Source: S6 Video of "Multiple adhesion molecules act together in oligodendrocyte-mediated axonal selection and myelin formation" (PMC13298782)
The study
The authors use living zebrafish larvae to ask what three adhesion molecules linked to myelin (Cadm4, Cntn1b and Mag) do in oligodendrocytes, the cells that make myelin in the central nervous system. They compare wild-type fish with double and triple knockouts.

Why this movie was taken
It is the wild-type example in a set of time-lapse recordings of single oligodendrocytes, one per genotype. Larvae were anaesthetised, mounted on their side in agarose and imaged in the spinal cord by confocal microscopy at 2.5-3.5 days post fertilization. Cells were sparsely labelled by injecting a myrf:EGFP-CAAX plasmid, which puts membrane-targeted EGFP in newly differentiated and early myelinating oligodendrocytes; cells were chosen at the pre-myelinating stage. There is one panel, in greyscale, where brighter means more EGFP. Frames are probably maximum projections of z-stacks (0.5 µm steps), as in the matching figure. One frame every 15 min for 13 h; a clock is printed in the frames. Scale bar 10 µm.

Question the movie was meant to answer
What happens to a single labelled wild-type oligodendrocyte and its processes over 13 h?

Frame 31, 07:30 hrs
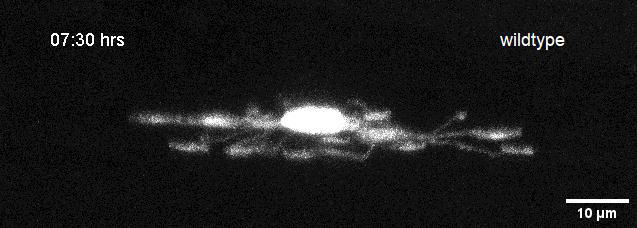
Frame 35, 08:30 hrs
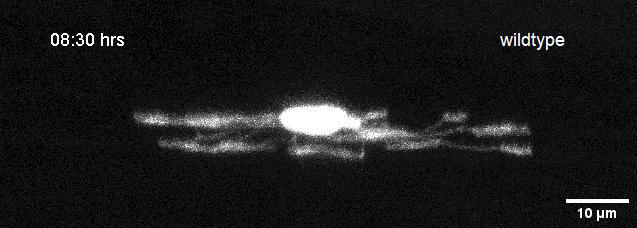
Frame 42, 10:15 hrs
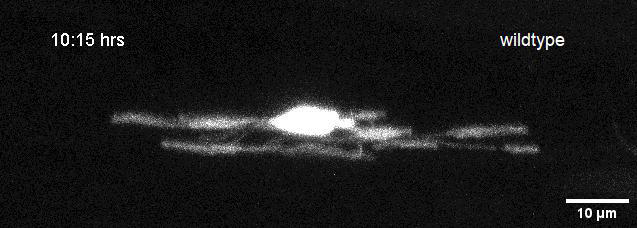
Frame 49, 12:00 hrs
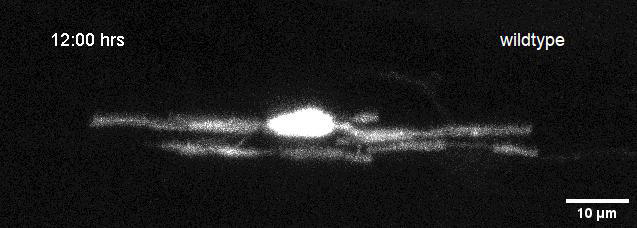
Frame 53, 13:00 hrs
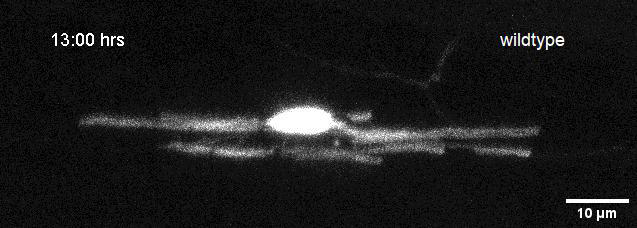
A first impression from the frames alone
Both distal segments keep nearly fixed outer ends at a shared axial level and grow mainly back toward the soma. From about 08:30 to 12:00 the outer ends of two segments on separate tracks stay within about 2 µm and close to the same distance from the soma, which is also roughly where the exploratory arbor ended from about 04:15. Their length gain is mostly on the soma-side edge. On the shorter side the upper band instead advances outward. A single cell therefore has segments growing in opposite senses relative to the soma. A common local limit (an existing sheath, another cell, a tissue boundary), limited process length, or preferential membrane addition at the supplied edge could explain it. The notes describe the lower patch's edges but not this shared limit.

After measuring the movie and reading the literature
Two young myelin sheaths share only a temporary limit
In one wild-type zebrafish oligodendrocyte, two outlying young myelin sheaths lengthened mostly at the end facing the cell body during separate growth spurts, but their outer ends lined up only for a few hours and then moved apart.

What cannot be tested comes first. No axon, neighbouring sheath or tissue landmark is labelled, so any cause for a sheath end stopping is untested, and the choice of reference frame matters.

The local pattern is real in one cell. Between 08:30 and 12:00 the outer ends of both right distal segments move under 2.3 µm in the image and stay within 1.7 µm of each other. The upper segment gains 3.5-5.2 µm on its soma side in frames 35-44, against 0.5-1.1 µm outward. The lower gains 4.4 µm on its soma side in frames 46-53 while its outer end slips back 1.1 µm. Both spurts stay soma-side if the soma is taken as reference. Over the whole of frames 35-53, however, the lower segment in that frame gains more outward (2.0 µm) than inward (1.3 µm).

The shared limit does not last. The lower segment has no net growth until about 11:15, so the two do not grow together. Their outer ends cross, from +1.7 to -1.1 µm. Distance from the soma is not constant: it rises 2.8-3.6 µm over the window as the soma centroid shifts away (which corrects wrong columns). On the left arm one end advances 8 µm and another barely moves.

Counting across cells weakens the general claim. A lasting common level is found in 0 of 3 cells. Of six growing segments with both ends measured, two are soma-side in both reference frames, one is outer in both, and three change with frame or window. In wild-type S2 the three outer ends sit at three levels. In the double knockout S7 the apparent inward growth of one segment is mostly whole-cell shift, so it is not support.

The likeliest account is ordinary: each end grows, stalls or slips on its own axon. Once an outer end stalls, further lengthening has to come from the inner end. A single tissue boundary, limited reach and preferential membrane supply are each less likely but not excluded. A faint process reaching the lower sheath end late came after the ends had stopped and so did not cause it.

The source paper counts sheaths and survival; Figs 2 and 3 and the text give no end-resolved growth. The nearest paper opened already treats neighbouring sheaths and other barriers beside nascent sheaths as limiting available axon. What remains is a single-cell description of a temporary alignment, of low interest.

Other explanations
1. One tissue boundary or neighbouring cell halting both ends (about 8%). For: temporary alignment. Against: ends cross by frame 53; 0 of 2 other cells keep a common level (S2 three levels; S7 left outer ends at x 66, 103, 65 in frame 32 become 60, 129, 81 in frame 53). A faint labelled process reaches the lower end from the right at frames 42-44 and another appears above the upper track from 47; identity and depth unknown, so weak evidence against a closed boundary.
2. Limited process reach (about 5%). Against: arbor earlier reached x about 550-560, beyond the final ends 531-538; upper end still advances in the last hour.
3. Preferential addition at the fed edge (about 10%). For: the lower segment's thin process joins its inner edge, which grows. Against: S6 left upper band and S2 distal segment extend at the outer end; only 2 of 6 are soma-side in both frames.
4. Drift, soma movement, projection or threshold explaining the inward bias (about 7%). For: reference frame changes the answer for 3 of 6 segments. Against: net lengthening is drift-free; both S6 spurts stay soma-side in either frame; the lower inner edge agrees across 40-60% thresholds, the upper outer edge varied up to 13 px at frame 35.

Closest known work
Nearest: PMC7523326 (Neural Dev 2020; passages opened). Same: zebrafish larval spinal cord, nascent sheath extension, available axon restricted by neighbouring sheaths and possibly by collaterals and varicosities, scored on each side of the sheath; retractions, stalls and growth described. Differs: axons labelled, no comparison of several sheaths of one cell at a common level. It also judged barriers unlikely to explain growth rates in some axon subtypes, which counts against treating barriers as the general cause.
PMC6805957 (Nat Commun 2019; passages opened): wild-type whole-sheath extension 1.1 ± 0.33 µm/h; neighbouring edges stop on close contact. Differs: not end-resolved.
PMC8445327 (Curr Biol 2021; passages opened): heminodes, neighbouring sheaths grow toward one another.
PMC10198724 (eLife 2023; passages opened): repeated ensheathment of axonal domains by one cell; different question.
PMC13676743 (iScience 2026; passages opened): fixed-tissue EM of sheath ends meeting at future nodes.
From memory, not found and not opened: pre-nodal neurofascin clusters halting sheath growth; single-axon sheath remodelling.
Left as new: only a description of one cell's two ends being temporarily aligned.

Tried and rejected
My a check soma and left-end statistics: wrong columns, withdrawn and recomputed in a check. S7 as support for somaward growth: withdrawn, because in frames 32-53 the soma (+2.6 µm) and the non-growing y154 segment (both edges about +2.3 to +2.6 µm) shift the same way, so most of the y140 inner-edge movement is whole-cell shift. Background registration: peaks too broad and inconsistent between bands. Outer-end jitter correlation (r = 0.40): partly common motion, not evidence of a shared anchor. Upper inner edge after frame 45: unreadable. The late faint process as the cause of the stop: it arrives after both ends had been nearly still for over an hour.

